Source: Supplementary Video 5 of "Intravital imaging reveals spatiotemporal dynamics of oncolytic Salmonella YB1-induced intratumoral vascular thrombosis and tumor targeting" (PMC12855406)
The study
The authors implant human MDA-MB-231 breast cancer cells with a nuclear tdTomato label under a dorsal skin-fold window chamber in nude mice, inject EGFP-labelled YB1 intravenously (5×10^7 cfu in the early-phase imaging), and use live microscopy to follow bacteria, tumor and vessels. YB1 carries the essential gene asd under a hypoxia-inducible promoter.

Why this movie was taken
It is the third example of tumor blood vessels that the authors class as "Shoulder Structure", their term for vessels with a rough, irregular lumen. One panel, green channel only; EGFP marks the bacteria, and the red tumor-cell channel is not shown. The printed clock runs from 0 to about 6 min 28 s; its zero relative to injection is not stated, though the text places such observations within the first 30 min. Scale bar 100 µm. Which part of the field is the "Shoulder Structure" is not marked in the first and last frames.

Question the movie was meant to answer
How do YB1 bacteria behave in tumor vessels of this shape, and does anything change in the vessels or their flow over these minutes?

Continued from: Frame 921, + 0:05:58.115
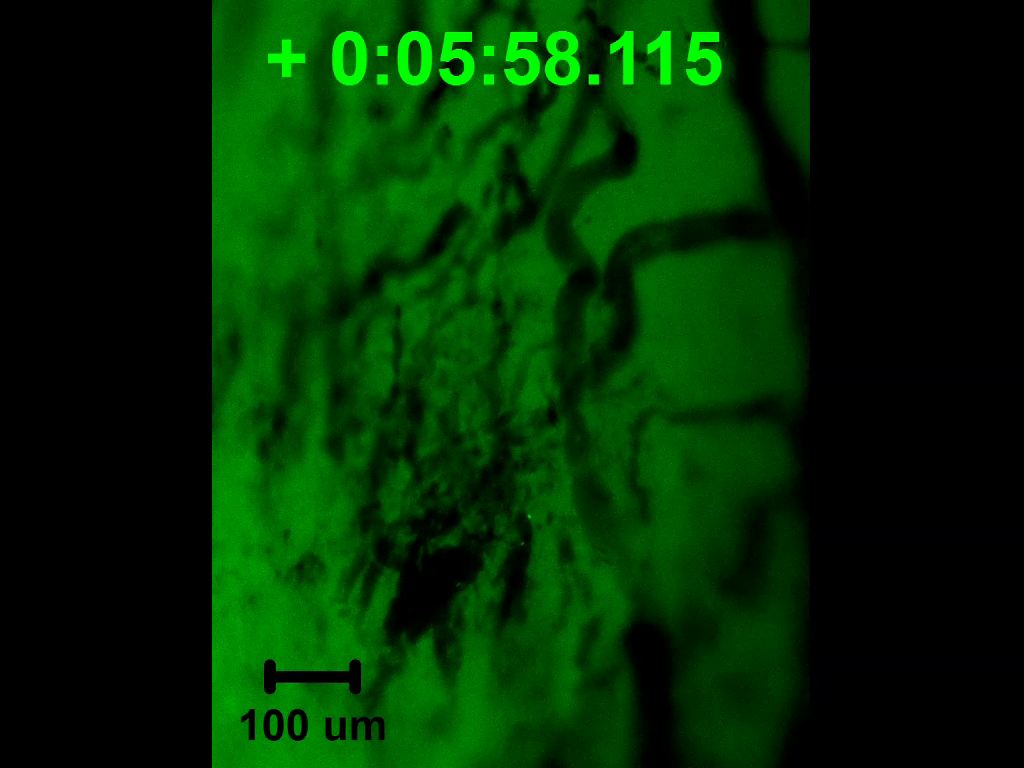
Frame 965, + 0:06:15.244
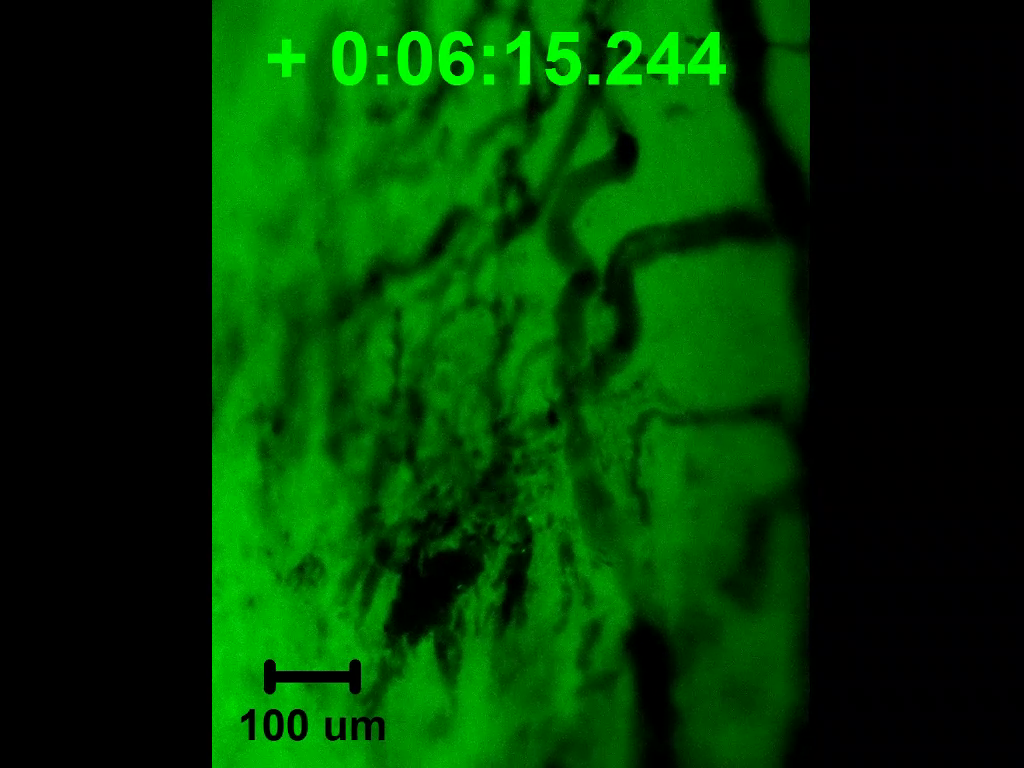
The mobile YB1 candidate now creeps along the dark channel it reached, moving about 8 µm in 17 s, or some 0.5 µm/s, away from the fixed candidate at that channel's tip. It dims but can be followed in every image. The slowdown after its faster crossing suggests it has entered a channel where blood barely moves, or has caught on the wall and is slipping. The fixed candidate and the faint third speck at the patch's inner edge hold their places, so three lodged or nearly lodged bacteria are plausible.

Blood in the smooth-walled trunk still runs in lanes and stays red-cell-poor. Pale streaks run through the upper limb at 6:01, the column looks more even by about 6:07, and a pale core returns at the bend at 6:09 with a scalloped upper margin. The scalloping could be red-cell clumps along the edge rather than a change in the wall, since the trunk keeps its width. The coil shows no matching streaks and is now darker than in the first minutes. No bacteria visibly gather in the trunk.

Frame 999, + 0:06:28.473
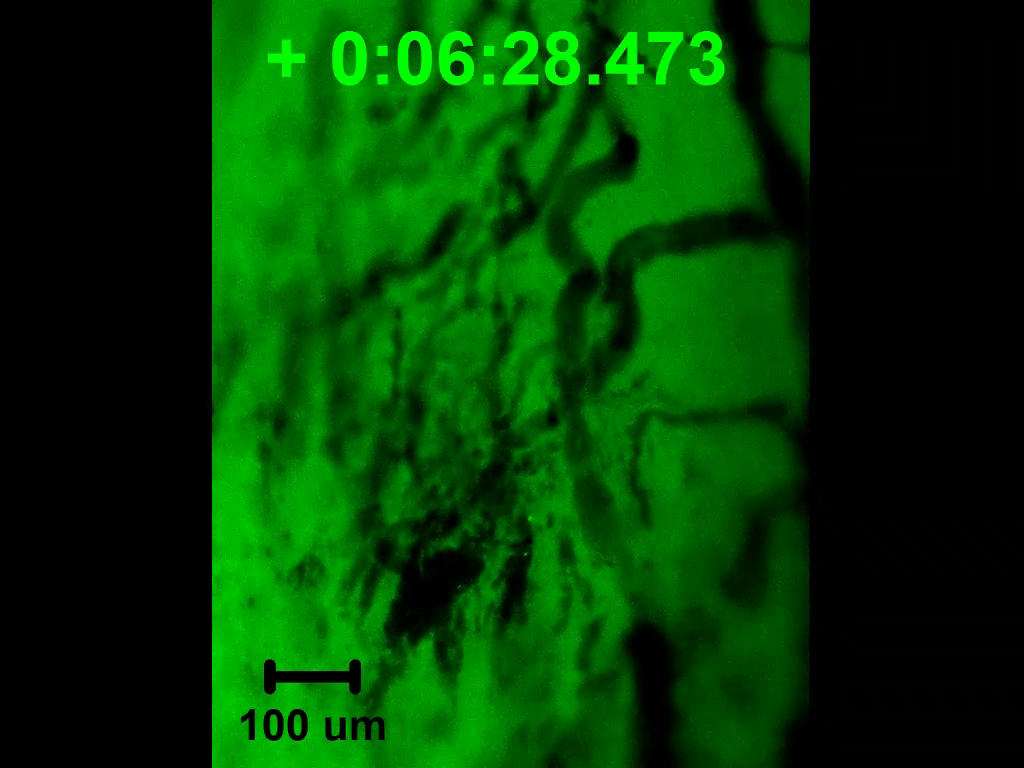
The vessel network ends the movie with its red cells shared out differently from its first minutes. The smooth-walled trunk, dark until about 3:00, is still carrying a paler, streaked column, at unchanged width. The coil beside it is darker than at any earlier stretch, and the knot's trailing channel remains cut off by a pale gap. Small alternations of streaked and even filling in the trunk continue over these seconds, but its average level is steady, so it neither recovers nor empties.

The mobile YB1 candidate creeps another 4 µm or so along its dark channel and ends about 42 µm from the fixed one. That spacing resembles the one before 3:00, but it now lies on a different side of its neighbor, in a different channel, after a continuous track, so it is the same object having moved. The fixed candidate and the faint speck at the patch's inner edge persist. A few YB1 cells probably lodge or creep in the tangle, but none visibly gather in the trunk, so this movie does not show that they disturb its flow.

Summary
The tumor is fed by host vessels and a tangle of fine, uneven channels around a dark patch. Red cells absorb light, so red-cell-rich lumens look dark. Red cells are redistributed several times. Between about 0:10 and 0:25 the knot and its trailing channel fill while a channel leading to the patch pales. The trunk beside the coil carries a dark column until about 3:00, pales briefly from 3:02, and pales lastingly from 3:41. After 3:52 the coil darkens and the knot's trailing channel loses its red cells. Trunk and coil keep widths of about 42 µm.

Blood in the trunk moves from the descending limb round the bend outward, at roughly 60 to 80 µm/s in the first three minutes. Later estimates scatter from about 100 to 230 µm/s, so the paling did not visibly come with slower flow.

One YB1 candidate stays fixed beside the patch. A second arrives at its edge near 0:36, drifts to a near stop, then shuttles back and forth from 3:54 and crosses to a neighboring channel at about 5:46 to 5:54. A faint third speck is present from about 2:05. No large build-up appears.

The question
The movie answers partly. YB1-like signals arrive, lodge and creep in the tangle (0:57, 1:47, 4:12, 5:58, 6:28) at micrometers per second; fast passage would be missed. Red-cell content does change: the trunk is dark at 1:47 and pale at 4:12, 5:08 and 6:28, without wall constriction, and the knot's channel is filled at 1:47 and cut off at 6:28. The trunk's paling sweeps in from upstream, so its cause lies outside the visible bend. No bacteria visibly gather in the trunk, and there is no bacteria-free control, so the movie does not show that YB1 causes the change. In experimental tumors, red-cell flux fluctuates without bacteria [PMC2033835]. The "Shoulder Structure" is unmarked. In the study's first movie of this class, a rough vessel turns very dark and the segment leading from it empties; here the dark patch is present from the start, and no vessel is seen to turn that dark.

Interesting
First, trunk and coil change in opposite directions, the trunk losing red cells while the coil gains them. If they share a junction, its red cells may be divided differently as pressures shift, perhaps because a channel in the tangle is blocked. I am confident of the change, less so of the junction, and not of the cause. High-speed imaging with labelled red cells and platelets, against saline-injected controls, would test it.

Second, one YB1 candidate travels about 80 µm net between 0:36 and 6:28, in bursts of up to about 5 µm/s with reversals. Confidence that it is one object is high, because it can be followed image to image. Reversals argue against simple rolling in steady flow; sloshing blood, a loose tether, its own swimming or riding on a leukocyte remain. Non-motile YB1 and inert beads of similar size, with a plasma label, would separate these.

Third, the candidates cluster beside the dark patch, possibly because blood there nearly stands still. Confidence is low, given two or three specks, and fixed ones could be autofluorescent. Pre-injection imaging and fluorescent dextran would help.

